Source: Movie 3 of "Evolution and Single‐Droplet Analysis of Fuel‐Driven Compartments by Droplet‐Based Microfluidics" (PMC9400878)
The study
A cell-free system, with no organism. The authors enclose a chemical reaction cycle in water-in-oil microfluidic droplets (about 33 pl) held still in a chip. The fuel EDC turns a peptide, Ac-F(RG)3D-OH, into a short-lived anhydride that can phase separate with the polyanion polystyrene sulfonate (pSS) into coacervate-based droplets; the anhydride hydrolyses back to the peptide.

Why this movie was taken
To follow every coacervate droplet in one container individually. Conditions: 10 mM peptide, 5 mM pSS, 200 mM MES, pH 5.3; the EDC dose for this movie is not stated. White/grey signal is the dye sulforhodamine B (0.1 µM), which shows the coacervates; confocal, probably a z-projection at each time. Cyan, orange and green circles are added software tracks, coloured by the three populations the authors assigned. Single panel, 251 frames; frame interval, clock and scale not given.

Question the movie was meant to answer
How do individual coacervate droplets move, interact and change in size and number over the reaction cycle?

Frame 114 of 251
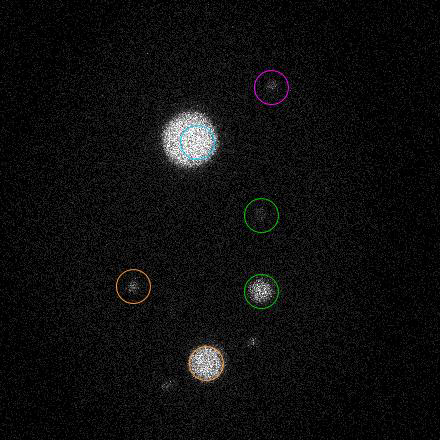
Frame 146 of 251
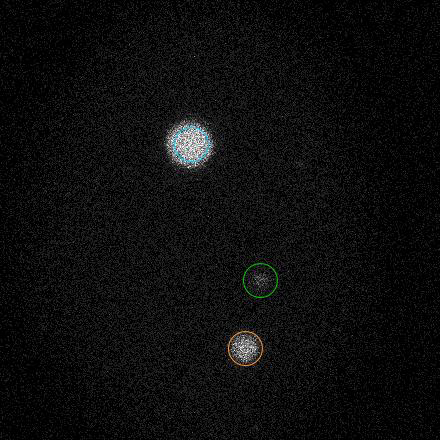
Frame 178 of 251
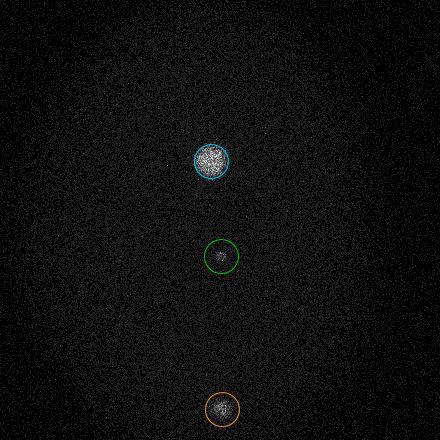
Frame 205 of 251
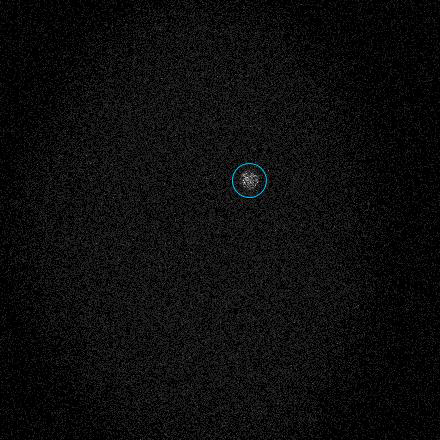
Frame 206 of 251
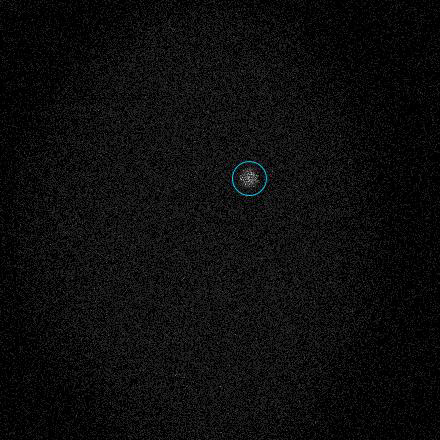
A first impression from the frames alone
Survivors of different size appear to lose a similar fraction of their width, which does not fit one shared diameter-squared law. Seen by eye, using the fixed track circle as a ruler: at frame 114 the largest body is about 1.6 circle widths across and the lower one about 1. By 172-178 the largest is about 1 circle width, yet the lower one is still visible at roughly 0.6. If both lost width squared at the same rate, even a changing one, the largest's loss (about 1.5 circle-widths squared) would have exceeded the lower body's whole starting value (about 1). Their fractional losses are instead similar, near 40%. Inference: each body may lose a similar volume fraction at a given moment, as expected if anhydride hydrolysis throughout the coacervate sets the pace, with the fractional rate rising as anhydride falls. A size-independent edge retreat is only slightly worse. This challenges the diffusion-limited reading in my summary, which used one body.

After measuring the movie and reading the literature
Two dissolving droplets shrink by similar fractions
As fuel runs out in one container, two of the three last liquid droplets lose a similar fraction of their width although one is much larger, which rules out the simplest diffusion-limited shrinkage; the third and smallest shrinks faster, and the source paper already plots this decay.

What could not be tested comes first. Anhydride was not measured, and neither other movie offers a repeat: one stops at nucleation, the other shows a different polyanion whose droplets swell. One container with three surviving droplets is the whole sample.

Late in the cycle, a large, a lower mid-sized and a small green-ringed droplet remain. The first reader judged that the largest and lower bodies lose a similar fraction of their width, which one diameter-squared law cannot give. Measurement confirms this. With rings masked, the radius falls from 26.4 to 15.3 px and from 16.5 to 9.3 px between frames 114 and 172: 42% and 43%. The largest loses 461 px^2 of squared radius, whereas the lower began with 272. By 178 the losses are 46% and 53%.

For this pair, a shared-rate law gives an exponent of 0.9 over 114-172; diameter-squared misses by 5.9 px, edge retreat by 1.3, volume-proportional loss by 0.54. Synthetic droplets with known laws, blur and coarse z-steps return close to the right exponent, and correction leaves 0.8-0.9.

Several measurements go against a pure volume rule. Over 114-178 the bootstrap range is 0.62-0.90; over 114-150 the exponent is 0.4. The green droplet loses more, 53%, and starts earlier: 0.17 per min over frames 95-114 against 0.03 for the others. Its early exponent against the largest body is about zero, where a volume rule should have read near one. So similar fractions hold for 2 of 3 survivors. Green is dim and poorly fitted at frames 132-152, so it weakens the rule without establishing another.

The likeliest account is mainly volume-proportional loss for the largest and lower bodies, with an extra surface or diffusive term that matters more in the smallest. Hydrolysis inside the droplets is the inferred cause; scaling alone does not prove it.

The result is the paper's own. It states that shrinkage rate scales with volume, that the three droplets share a rate constant and that hydrolysis sets the pace. Figure S12 normalises these same droplets, and S13 repeats it in two containers, where one small droplet also runs ahead.

Left over is the time course. The paper calls the decay exponential with k4, 0.51 per min. The largest droplet's rate instead climbs from 0.12 to 0.6-0.9 per min, and a single exponential is rejected, while the modelled anhydride falls at roughly 0.18 per min by eye. A solubility threshold could explain this, but my rebuilt model does not match theirs. Interest is low.

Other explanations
1. Shared diameter-squared loss alone. For: natural default for a dissolving sphere; the lower/green pair nominally prefers it before frame 150 (weakly). Against: RMS 5.9 px for the largest/lower pair, 3.3-5.5 px for green pairs over 114-172 after correction; controls would have detected it. About 2%.

2. Size-independent edge retreat. For: best for largest/green over 90-130 and slightly better for largest/lower over 114-150. Against: about twice the RMS over 114-172 and 114-178 for largest/lower. About 13%.

3. Mixed volume and surface or diffusive loss. For: n below 1, green faster early, smallest S13a droplet faster. Against: the lower body needs only a small extra term (c about 0.07 of R0^2, against 0.22 for green), and green is near the optical limit. About 20% as a substantial term in the largest/lower pair; likelier for green.

4. Blur, ring or dimming artefact. For: fits read about 1-2 px low, and smaller bodies dim more. Against: correction and synthetic controls keep the result; integrated brightness also falls to 0.23 and 0.18 by 178. About 3%.

5. Neighbour or flow effect slowing the lower body. For: green comes within 44 px of the lower body. Against: the largest stays at least 196 px away. Flow itself was not measured. About 2%.

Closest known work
Nearest: PMC9400878 (source, opened): same movie, same three droplets, same volume scaling and hydrolysis explanation. Left over: the explicit exclusion of a shared diameter-squared law for the largest/lower pair, the exponent, the departure of the smallest body, and the non-exponential rate.

PMC11865504 (opened at passages): same peptide/pSS chemistry; volume-dependent efflux by deactivation inside, surface-dependent influx. Differs: sustained fuel and size control, not final dissolution.

PMC9828839 (opened at passages): pSS/pU droplets, critical coacervation concentration; no size-scaling test found in the passages read.

PMC7560875 (opened at passages): pU droplets with vacuoles and fragmentation.

PMC8217494 (search result only): active coacervates resisting Ostwald ripening.

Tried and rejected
Fixed-threshold radii: ring-contaminated. "All three lose equal fractions": rejected, the green body loses more and earlier. "Early windows cannot separate the laws": withdrawn, since the largest/green fits at 90-130 and 114-150 go against n=1. Single exponential for the largest body: rejected. Rebuilt kinetic model: does not match S6g. s003 as replicate: survivors swell and fragment. Green at frames 132-152: dim, unstable fits, partly filtered, so green results are weak in both directions.

